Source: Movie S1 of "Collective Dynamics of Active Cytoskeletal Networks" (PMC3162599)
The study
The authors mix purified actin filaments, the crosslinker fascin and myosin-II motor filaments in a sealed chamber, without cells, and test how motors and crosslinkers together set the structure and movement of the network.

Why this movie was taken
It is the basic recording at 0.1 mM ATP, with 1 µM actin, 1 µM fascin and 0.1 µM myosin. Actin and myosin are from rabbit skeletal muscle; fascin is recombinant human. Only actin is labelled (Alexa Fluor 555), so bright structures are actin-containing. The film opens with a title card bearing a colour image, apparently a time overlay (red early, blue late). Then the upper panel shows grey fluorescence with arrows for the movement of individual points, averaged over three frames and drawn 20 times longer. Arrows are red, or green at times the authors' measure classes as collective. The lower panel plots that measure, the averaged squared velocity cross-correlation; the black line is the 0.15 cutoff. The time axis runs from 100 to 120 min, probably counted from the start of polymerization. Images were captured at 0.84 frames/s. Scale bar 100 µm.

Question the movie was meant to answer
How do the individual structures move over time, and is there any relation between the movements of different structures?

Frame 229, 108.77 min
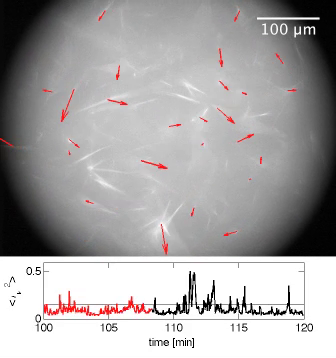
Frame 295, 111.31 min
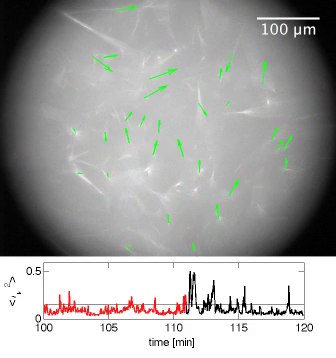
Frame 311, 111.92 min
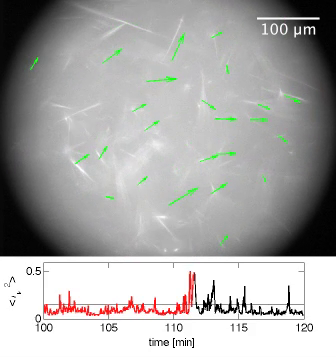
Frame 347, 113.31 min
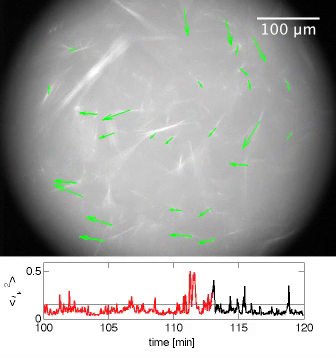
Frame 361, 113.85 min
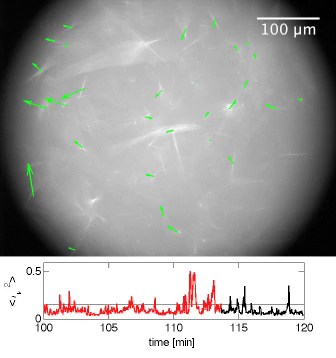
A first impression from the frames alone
The strongest burst and the later swirl may be one event: the common direction turns clockwise from up, to right, to a clockwise circulation. Seen: structures move mainly upward near frame 295, up-right or right by frames 311-313, right at the top with down and left motion lower by frame 327, then down on the right and left along the bottom near frames 342-347, with up on the left soon after. Inference: this sequence fits a large clockwise vortex whose centre starts to the right of the field, passes below it and enters it. If so, the two top peaks and the 113 min peak are successive views of one moving flow, not separate ruptures. Local bundles turning in different directions and lulls in the measure argue that it is not the whole explanation.

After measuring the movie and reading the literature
Two-minute clockwise whirl in a motor-driven actin gel
In one recording of a cell-free mix of actin, fascin and myosin, the visible network (over 300 µm) turned clockwise by about 20 degrees during roughly two minutes, spanning two bursts and the lull between them; what drove the turning is untested.

The movie shows purified actin bundles crosslinked by fascin and pulled by myosin at 0.1 mM ATP. The first reader proposed that the strongest burst and the later swirl are one event, a clockwise vortex moving through the field. The decisive tests of cause (tracer beads, a wider field, repeat films) do not exist, and this is one event in one movie.

The turning is real. I measured motion from the grey actin image with the arrows masked, after checking the method on a known shift. From frame 300 to 312 the common direction swings from up to right. From 310 to 358 (115 s) the rotation is clockwise in 33 of 33 time steps, each above zero by bootstrap, averaging 20.8e-3 per 3.6 s step against 0.95 +/- 5.8 elsewhere. The authors' arrows agree, and shuffling their positions abolishes it. At frame 319 the flow is a closed whirl over 300 µm wide. Bundles turn as material objects by 19°, against 20° expected. Divergence averages near zero, so contraction to a point is not the main motion. Nothing similar occurs without ATP or at high ATP.

Several measurements limit this. One linear flow explains only about half the motion. At frame 322 speed returns to baseline and the clockwise area drops to 61%. Through 304 and after 354 strain exceeds rotation.

The reader's mechanism is therefore partly right. No centre to the right can be located early. The centre does enter from below at 312-315 and rises across the field by 321; then it wanders, goes out, returns, and leaves at upper left near 345. The economical description is sustained rotation with pulses of translation. A travelling vortex cannot be told apart from that.

I first thought the published index largely missed the rotation. That was too strong: 20 of 33 event steps are coloured collective, and the trace is clearly below cutoff only around frames 317-325, where the whirl is centred in the field. The index squares anti-correlated motion and counts it.

The paper uses this episode in Figure 1, and panel D draws the whirl, but its text describes movement in one approximate direction for up to 30 s and never mentions rotation. Moving vortices are known in models of actomyosin layers. What is left is a measured case in a crosslinked gel. Motor drive through the network is inferred; transport by the fluid, or a pull from outside the field, is not excluded. Handedness from one event means nothing yet.

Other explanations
1. Separate ruptures whose directions follow one another: about 15%. For: speed pulses near 111.55, 111.9, 112.35, 112.9, 113.4 min; speed back to baseline at 322-325. Against: clockwise curl in 33 of 33 steps, while elsewhere it changes sign.

2. In-plane contraction as the main motion: about 3%. Mean divergence near zero; a weak inward flow (-0.2 to -0.8 px/step at many radii) does accompany the rotation. Contraction outside the field dragging this region is not excluded and is a possible driver.

3. Passive flow of the fluid (convection, leak, disturbance) carrying the actin: about 12%. For: area-preserving whirl; about 1.1 µm/s exceeds the roughly 0.57 µm/s mean run velocity in Fig 3C (calibration uncertain). Against: pulsatile, one event in 20 min, nothing like it in S2 or S3.

4. Stage or camera motion: under 3%. Drift gives no curl, and bundles turn. Fixed-feature test inconclusive.

5. Arrow or tracking artefact: excluded by arrow-masked flow and the orientation test.

6. Molecular chirality: no support from one event; a brief rotation at frames 58-66 was counter-clockwise.

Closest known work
Nearest: PMC3162599 (source, opened in full): same data; Fig 1D draws the whirl. Left as new: its measurement as rotation, its 115 s span across the lull, the matching turning of bundles, and the link to the 113 min peak.

PMC3388086 (opened at search passages): same actin/fascin/myosin system; multiple contraction waves and long-range connectivity; macroscopic contraction, no rotation in the passages returned.

PMC4753493 (opened at search passages): model of an incompressible contractile actomyosin layer with travelling vortices; it also cites swirling actin in vitro. Same kind of moving vortex; theory only, no fascin bundles.

PMC7349012 (opened at search passages): actomyosin clusters in droplets move and rotate about their own centres; single-cluster scale. Its reference list includes rotational flow in confined microtubule networks (not opened).

PMC10416814 (opened at search passages): actin-microtubule composites with directional flow; no vortex in passages returned.

PMC6018151 (abstract only): contraction of an actomyosin sheet generates fluid flow. PMC4269833 (abstract only): chiral cortical flows in worm zygotes.

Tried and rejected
Centre starting to the right: not supported, though arrow fits at 306-310 lean to the lower right.
Single smooth vortex pass: rejected; the centre re-enters and leaves.
'The authors' index misses the rotation': narrowed strongly. 20 of 33 event steps are drawn green. The plotted trace is clearly under its cutoff line only at about 111.85-112.15 min (frames 317-325), including steps 318, 319 and 321 at near-peak speed. The image-flow version of the index is not low at 318 (0.26), the arrow version is (0.11), and my copies correlate only 0.55-0.58 with theirs. Colours are an imperfect proxy: 21% of steps green against about 9% stated for the movie.
Stage motion by fixed features: inconclusive.
S2 flow: failed in a check, completed in a check. First index script crashed.

